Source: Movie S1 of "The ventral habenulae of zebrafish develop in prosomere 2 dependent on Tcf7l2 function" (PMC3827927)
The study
The authors use long-term 2-photon imaging, laser ablation, cell tracking by photoconversion and mutants to study how the habenulae, paired nuclei in the dorsal diencephalon, and their connections develop in zebrafish.

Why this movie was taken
It is the overview recording of the developing habenular circuit. A living Et(-1.0otpa:mmGFP)hd1 transgenic embryo, with no other treatment mentioned, is seen in dorsal view, anterior to the left, in one panel. The transgene labels the habenular nuclei and their projections with GFP, and also a bilateral group called the thalamic-epithalamic early projecting cluster (ThEPC). Each frame is a maximum intensity projection of about 300 µm. Colour shows z position, not different markers; the bar at left is the depth scale (which end is dorsal is not stated). Arrows and arrowheads are author annotations: white for ThEPCs and habenulae, red and green for a second and third cluster of projecting neurons. Stacks every 40 min, from 32 hours post fertilization to about 92 (the caption prints '92 dpf', probably an error); the clock runs 00:00:00 to 59:20:00 (h:min:s). Scale bar 50 µm.

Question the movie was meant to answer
Where and when do GFP-positive cell groups and projections appear, and do their positions relative to each other change over time?

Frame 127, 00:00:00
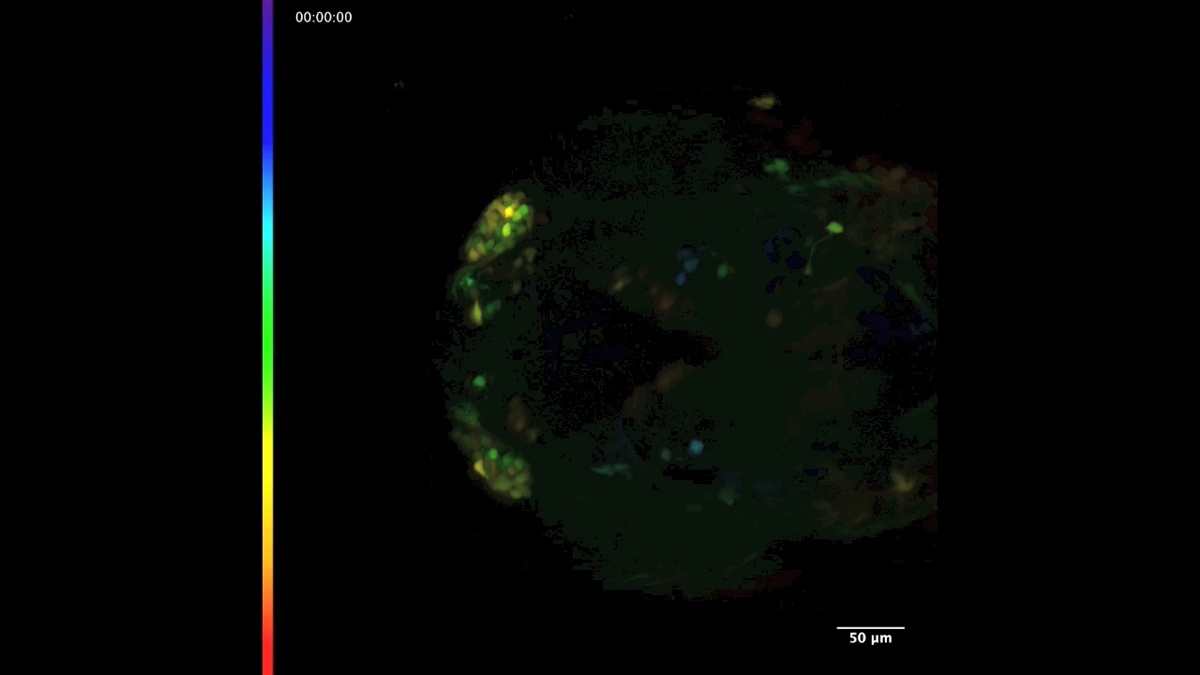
The habenulae are paired nuclei in the dorsal diencephalon that relay forebrain signals to the midbrain and hindbrain. From other work, their inputs arrive through the stria medullaris, and their axons descend in the fasciculus retroflexus, many to the interpeduncular nucleus. In zebrafish, left and right habenulae differ in neuron composition and connections. This circuit must be assembled as neurons are born, settle and extend axons while the brain changes shape. Following the transgene's GFP should show when habenular neurons, the ThEPCs and other projecting clusters appear, and whether they shift relative to one another.

At 32 hpf the labelled circuit has barely begun to show itself. The strongest GFP is in two compact cell groups at the anterolateral edges of the head, probably the olfactory placodes; thin processes and a few cells lie medial to them, perhaps early olfactory axons reaching toward the forebrain. Behind them, the diencephalic region holds only scattered, mostly dim cells, with no recognisable paired habenulae, ThEPC or commissure. Most habenular precursors have therefore probably not yet switched on the reporter, though weak expression could go undetected. Farther back, one bright cell sends a slender process toward the midline, so a few isolated cells already look neuronal.

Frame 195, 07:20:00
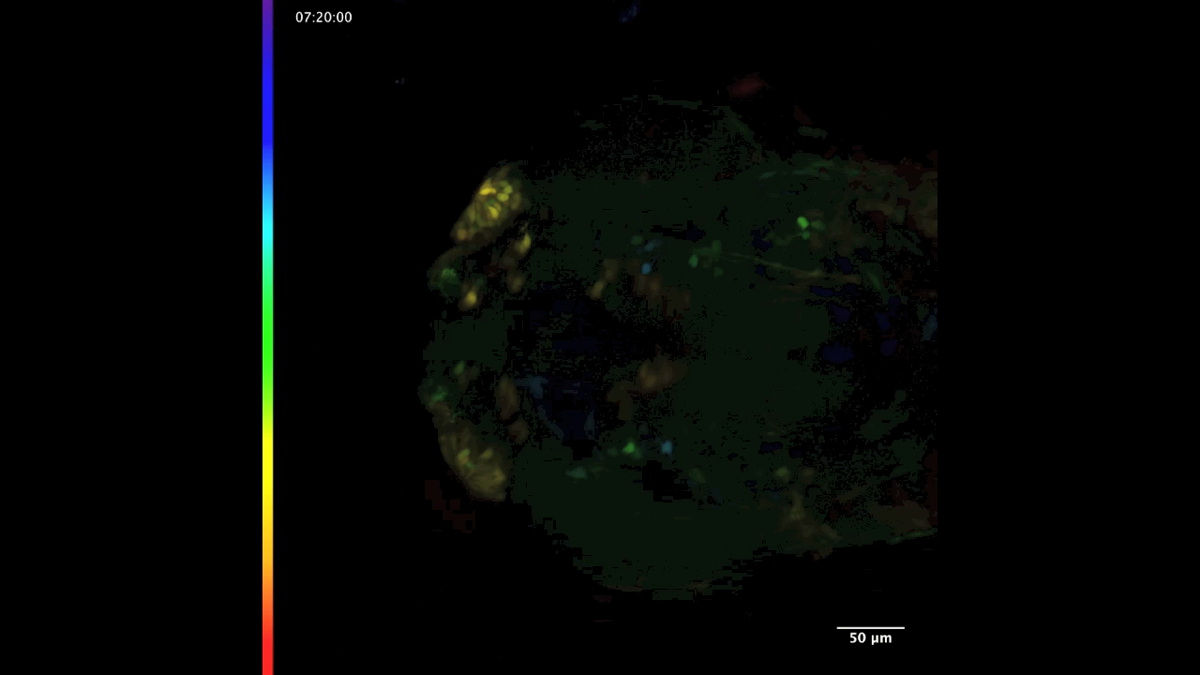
Individual neurons are now laying down long axons, although no paired habenulae have appeared yet. The posterior neuron seen earlier was the first to extend: between 00:00 and 04:00 its process lengthened from about 40 to nearly 130 µm, roughly 20 µm/h, and changed depth on the way. Its tip reached the midline by about 03:20 and carried some 20–30 µm past it, so this was a growing, probably commissural, axon. From then on it became too faint to follow, and fading and retraction cannot be told apart here.

A second axon emerged from about 02:40, from a small cell group in the diencephalic region on the same side. It ran posteriorly at roughly 35 µm/h, a pace typical of a growth cone on a permissive path, and reached about 130–150 µm by 07:20. From about 05:20 a second bright tip advanced behind it on the same track, so a later axon is probably following the first. The cells behind them could be early ThEPC neurons, but the frames do not identify them. A few labelled cells lie roughly opposite, without a comparable axon, so the two sides may differ in timing or just in detectable label.

The strand from one placode to a medial tuft persists, supporting olfactory axons.

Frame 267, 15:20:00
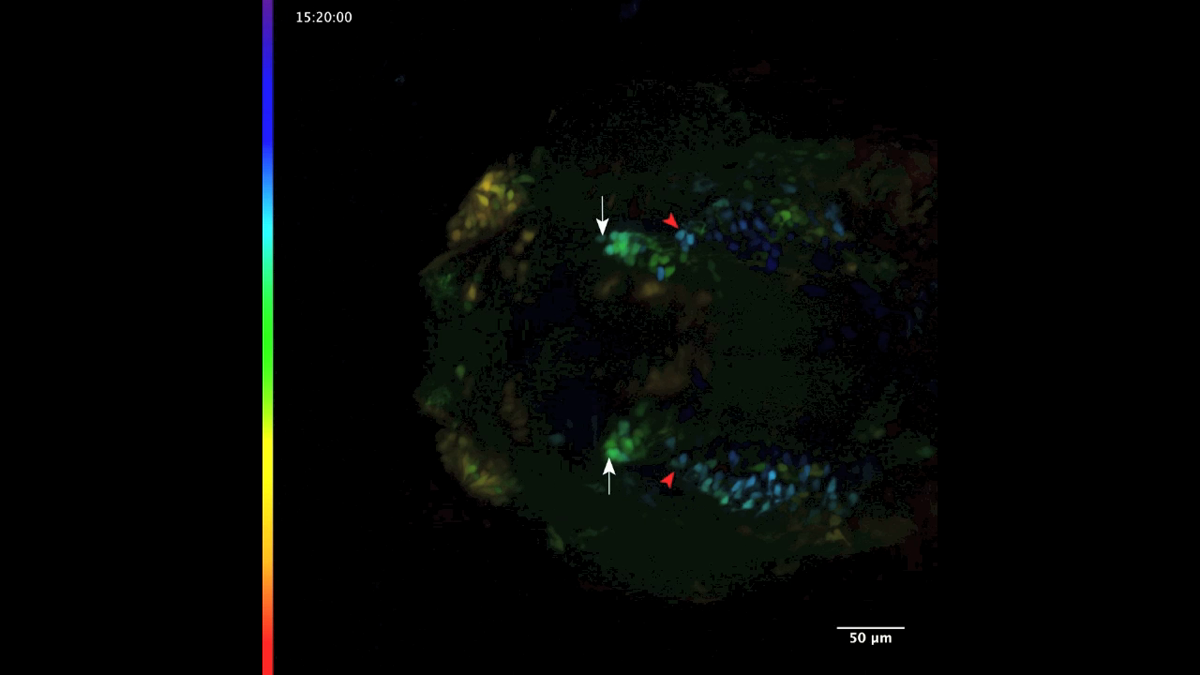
The ThEPCs have now become recognisable as a bilateral pair. Between about 39 and 47 hpf, the few labelled cells on each side of the diencephalon grew into compact clusters, obvious by 11:20 and brighter since. New cells lit up among or beside the first ones, and some medial ones are elongated toward the midline. Neurons maturing and switching on the reporter in place probably explain part of this, but not all. In the authors' companion recording of another embryo's left ThEPC, taken every 10 min, dim labelled cells medial to the cluster divide, and one tracked cell moves about 25 µm laterally to its edge over some six hours. Such slow single-cell arrivals would be easily missed here at 40 min intervals. The near-matching timing suggests the two sides share a schedule, so the cells opposite the early axon were probably the first ThEPC cells there. That axon, now barely detectable, arose behind the main cluster, leaving its identity open.

From about 10:00–12:00, a second population switched on posterolaterally and filled out quickly into a broad field on each side. The authors mark its anterior end, or a small group there, as the second projecting cluster; the rest may be midbrain, perhaps tectal, neurons. The two fields' different depths could simply reflect a tilted head. Habenulae are not yet distinguishable.

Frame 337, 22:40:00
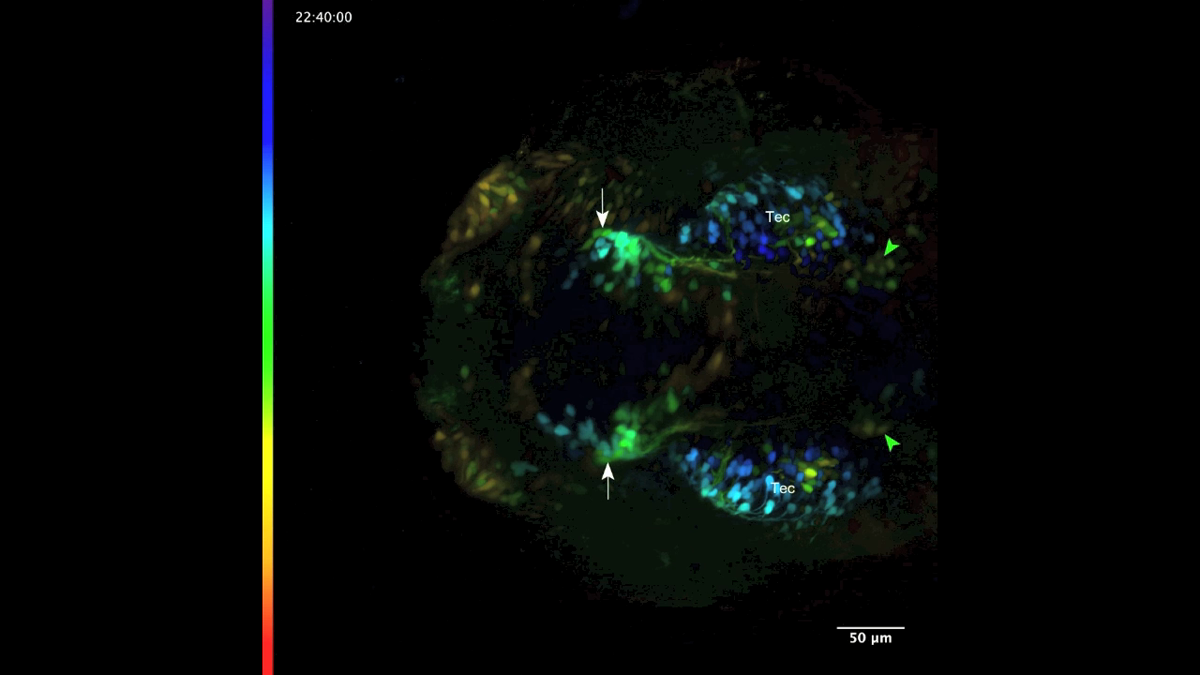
The ThEPCs have become projecting nuclei: both now send axon bundles posteriorly, passing medial to the tectum. Only faint processes left the clusters at 15:20. By 18:40 the bundle on the side with the early axon was distinct and thickening, while the opposite one lagged. By 22:40 that opposite side has a thin process reaching roughly 100–130 µm back, perhaps a pioneer. The axons change depth as they run back, away from the tectal level, so probably ventrally. Thickening suggests later axons following earlier ones, although rising GFP would look similar.

Authors' labels now identify the broad posterolateral fields as tectum, as suspected, with more and brighter neurons. From the second cluster's area on the leading side, two fine processes grew out after about 16:40 and turned medially, one at roughly 30 µm/h at first, coming within about 10 µm of the midline by 19:20. Thin strands still hold this position at 22:00, so they may pioneer a crossing, but none is seen to reach the other side. Behind the tectum, the marked third cluster has switched on.

Additional cells lit up anterior to the ThEPCs, from about 16:40 on the lagging side, which has three or more by 19:20, and only from about 20:40 on the other. They could be the first habenular neurons, but nothing yet confirms that.

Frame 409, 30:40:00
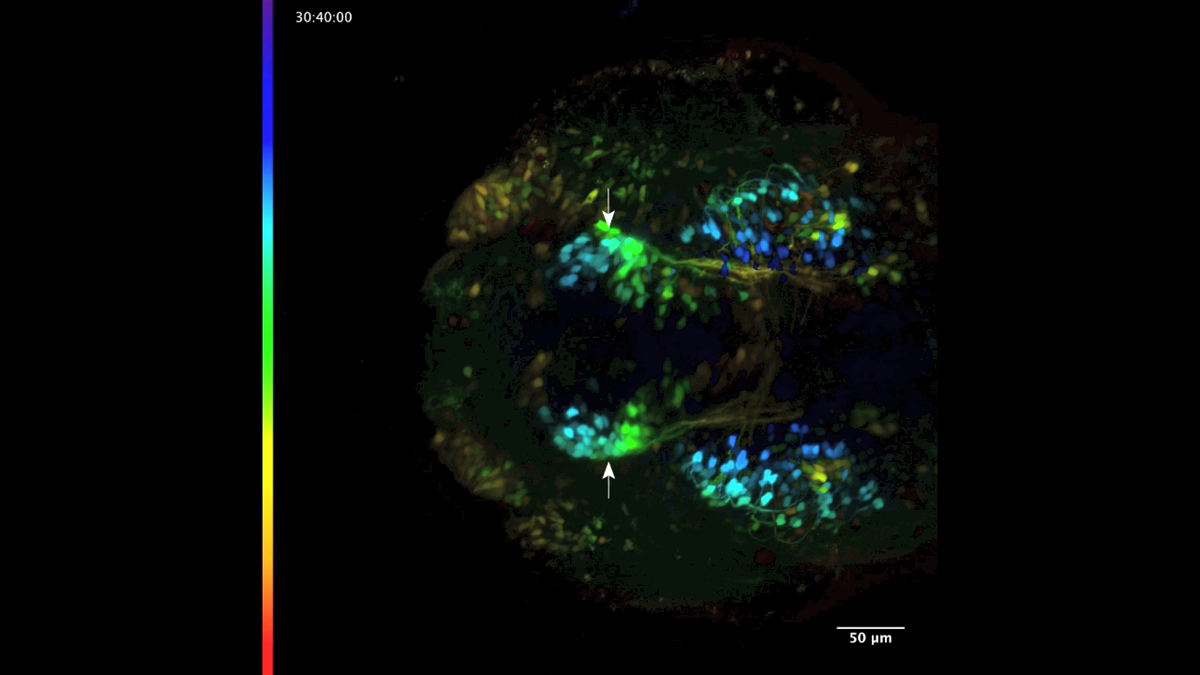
The habenulae have now joined the circuit: the authors' labels at 23:20 (about 55 hpf) confirm that the cells lighting up anterior to the ThEPCs were the first habenular neurons. The left habenula led by about four hours, with several GFP-positive cells while the right had only a few dim ones; the right then filled in, and by 30:40 both form groups of similar size touching their ThEPCs. Other work finds that left habenular neurons are born earlier [PMC2666075], which could explain this lead, although reporter onset is not birth date. Notably, the right ThEPC had led in axon growth, so the two asymmetries run opposite ways.

Both ThEPC bundles thickened, the left largely catching up. Habenular axons may be following these tracts, but they cannot be singled out here. By 25:20 more right fibres fan medially out of the tract, close to where the second cluster's thin strands already lay. Left fibres join from about 26:00–26:40, and by 27:20–28:40 a sparse strand spans the midline. Position suggests that the early strands guided later commissural axons, but the source of the crossing is unresolved. A second right-sided fan about 40 µm farther back does not visibly reach the left. Tectal neurons meanwhile elaborated curved processes along the tectum's lateral margin.

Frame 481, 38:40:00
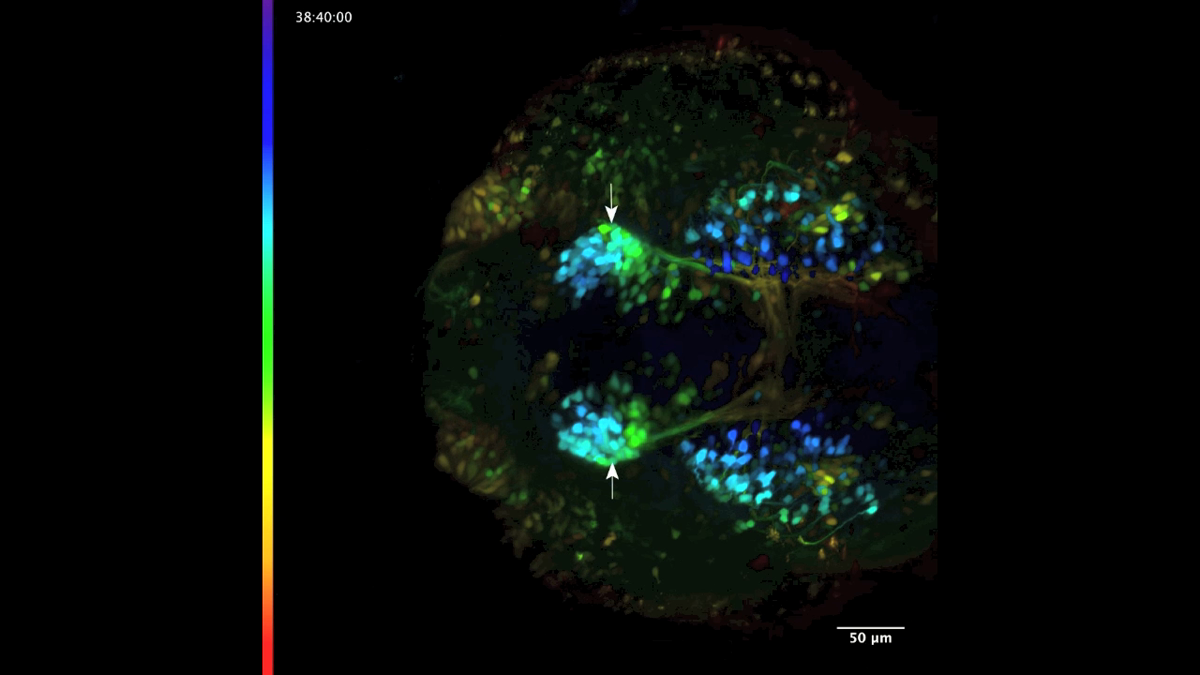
The circuit's main change is at the midline, where sparse crossing fibres have consolidated into a robust bundle. More of the right fibres that had begun to bend out of the longitudinal tract now sweep medially, and by 38:40 a brighter band, about 20–25 µm wide, joins both sides. The authors mark it at 32:00–33:20 with the white used for ThEPCs and habenulae, which supports an origin there. Its depth, apparently well below the tectum, fits axons turning at the ventral midline. From other work, single habenular axons cross the midline repeatedly in the interpeduncular nucleus [PMC2292717], so this is probably that target or its approach, although ThEPC axons may contribute and a separate commissure is not excluded. Other right fibres run on caudally past the turn at a still deeper level, near the third cluster's cells, so not every labelled axon takes the crossing; their source is unresolved.

The habenulae meanwhile filled with more, brighter neurons, enlarging several-fold in labelled area and adding dim cells medially on the left. Their cells now abut and partly overlap the ThEPCs in projection, but the ThEPCs keep about the same visible area and the same place posterior to them. In situ reporter onset and growth of the habenulae could explain this without ThEPC migration.

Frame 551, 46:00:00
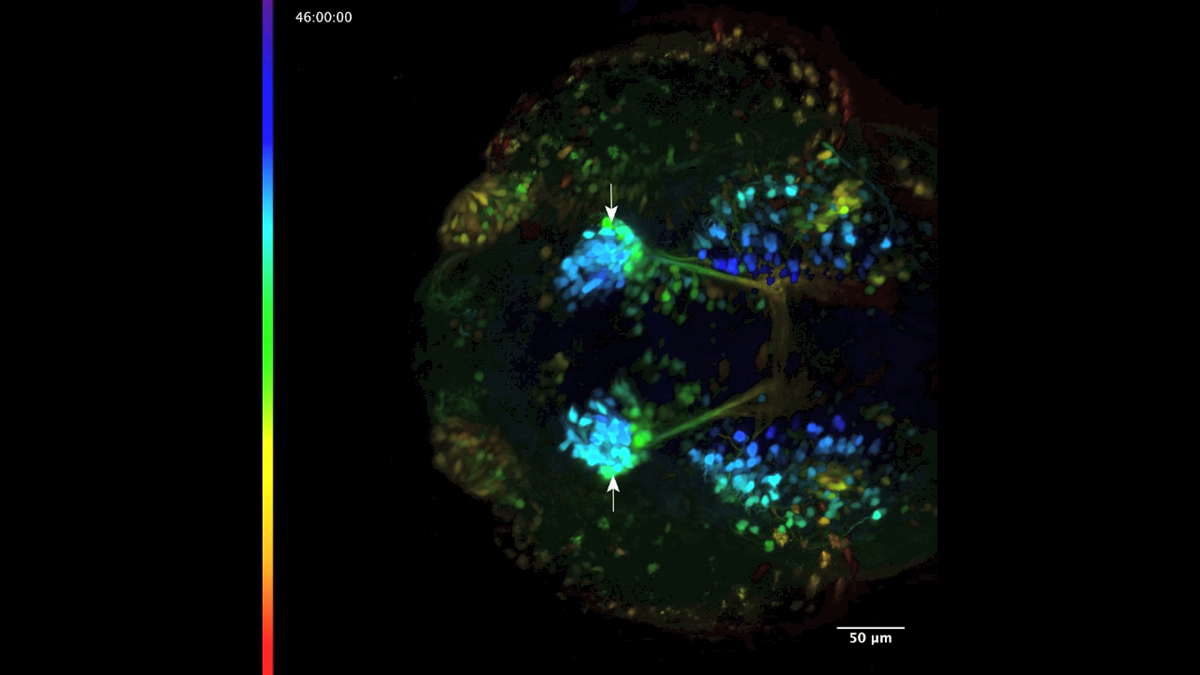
The habenular circuit is now consolidating more than adding new routes. The crossing fibres, a loose band of several strands at 38:40, draw together from about 22 to about 15 µm wide by 42:00 and stay that way. Both longitudinal tracts also become straighter and more cord-like, and the left one loses much of its splayed edge. Later axons probably fasciculate with earlier ones, though loss or dimming of stray fibres would look similar. The tracts still leave past the posterior ThEPC cells, so habenular and ThEPC axons remain inseparable.

The habenulae have become denser. On the right, more of the combined group lies at depths near the tectal level, while the tectum's own depth changes little, so a simple head tilt is unlikely. New neurons added above older ones could explain this, as could tissue rearrangement. The ThEPCs lose a third to a half of their visible area and now show mainly as posterior and lateral rims, so in this interval habenular cells begin to hide them rather than just touch them. Individual migration is still unproven.

On the right, a long process now curves around the tectum's posterolateral margin.

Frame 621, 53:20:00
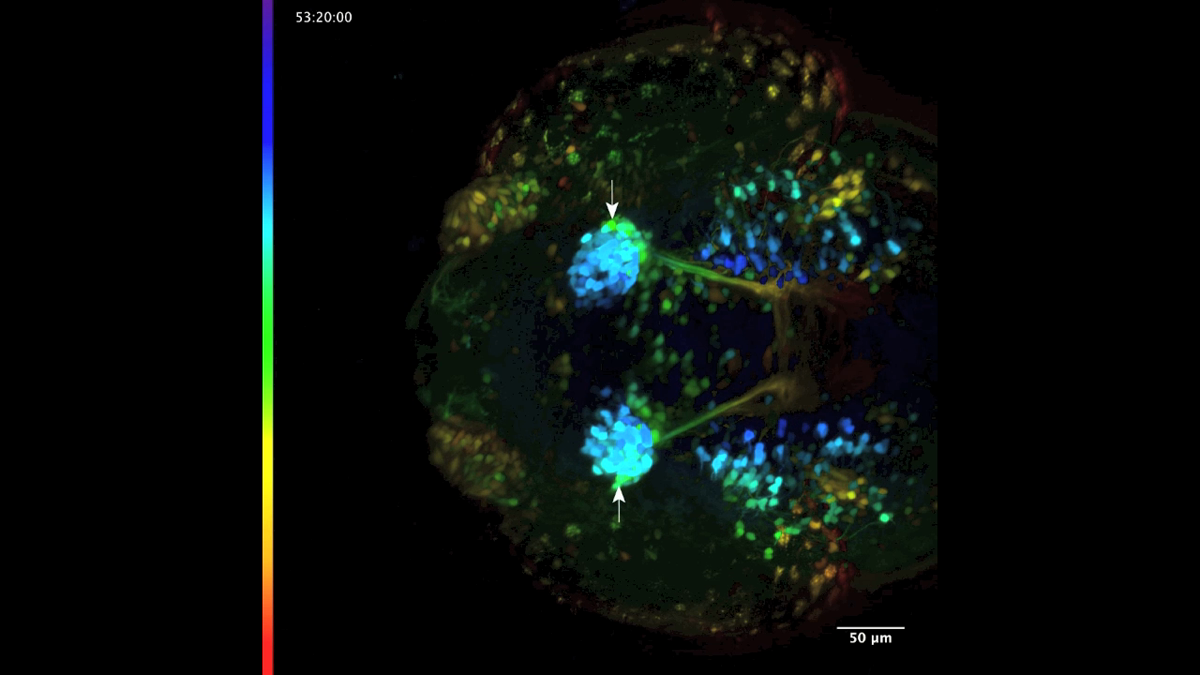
The habenulae are reshaping from loosely edged groups into compact, rounded nuclei. The right one largely loses its anteromedial taper, and on both sides the cell bodies look closely packed. The change is unequal: the left nucleus's anterior edge draws back by about 16 µm and its centre moves roughly 14 µm posteriorly and 5 µm laterally, shortening its visible tract, whereas the right anterior edge draws back only about 7 µm. Over the same hours the tectum, the medial thalamic cells and the crossing also shift posteriorly, by about 2–5 µm, while the olfactory placodes hold still. Growth or stretching of the brain behind the placodes therefore probably carries much of the right nucleus's shift, while the left moves beyond its neighbours and must rearrange or deform locally. New reporter onset alone would not retract an edge.

The ThEPCs persist as small lateral and posterior groups beside the habenulae, whose cells cover more of them in projection. Relative displacement now seems likely on the left and less certain on the right, although individual cells still cannot be followed.

The tracts and crossing persist without a new major route, suggesting established wiring is kept as the nuclei reshape. Faint, deeper signal becomes more visible behind the crossing, perhaps axons extending caudally, but no growing tips are resolved.

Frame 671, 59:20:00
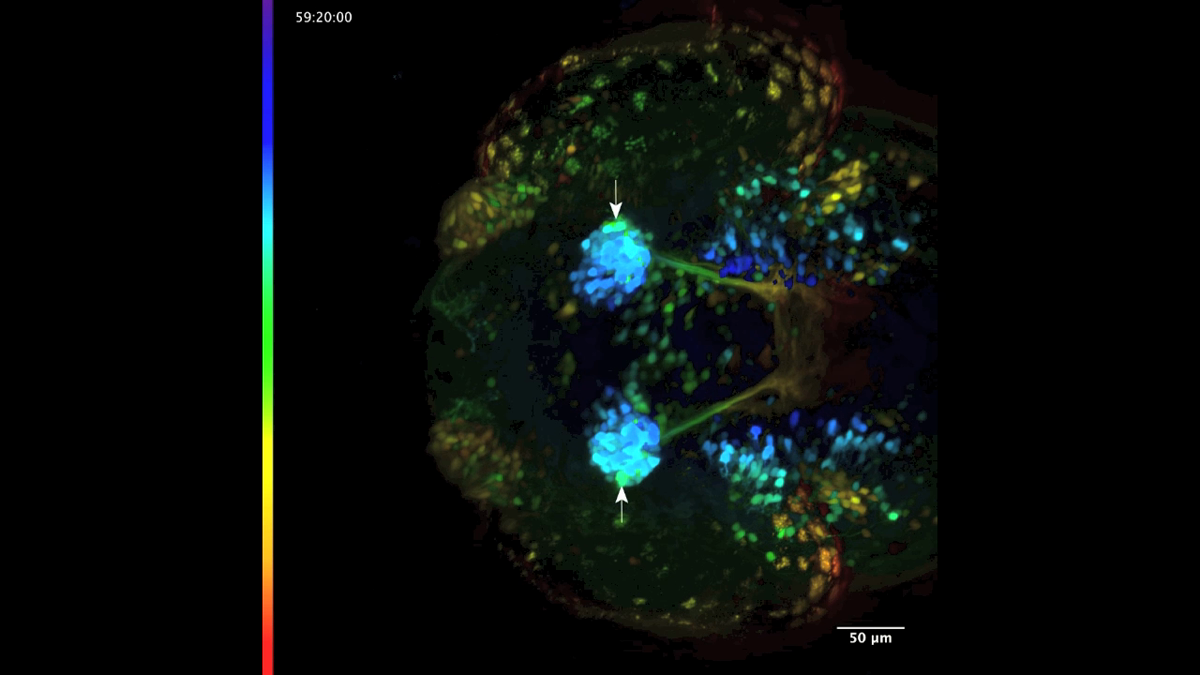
Habenular axons are probably filling in their midline target. The crossing was a narrow strand with faint fibres behind it, and it thickens caudally over about six hours into a broad, nearly continuous band, roughly 35 µm along the anterior-posterior axis. Its anterior edge hardly moves, so the growth is at the caudal side. Newly arriving axons wrapping or branching in the interpeduncular nucleus would explain this, though brightening of existing fibres would look similar. This also makes the narrowing I described at 46:00 a temporary state.

The habenulae stay compact and move posteriorly by only 2–3 µm, no more than the tectum and thalamus around them. On the right, the ThEPC rim where the tract exits gives way to cells at habenular depth, leaving a small lateral cap; the left keeps a lateral tip. Occasional specks at ThEPC depth within the nuclei suggest that ThEPC cells lie beneath habenular neurons rather than being lost. The authors' companion photoconversion stack supports this: at 4 dpf, GFP-positive cells marked in the ThEPC region at 2 dpf lie along the lateral and posterior habenular rim and in deeper layers beside the tract, and its caption assigns some to the ventral habenula.

By about 91 hpf, then, habenular neurons that first appeared anterior to the ThEPCs lie medial to and over them. Without tracking, this movie cannot show which population moved.

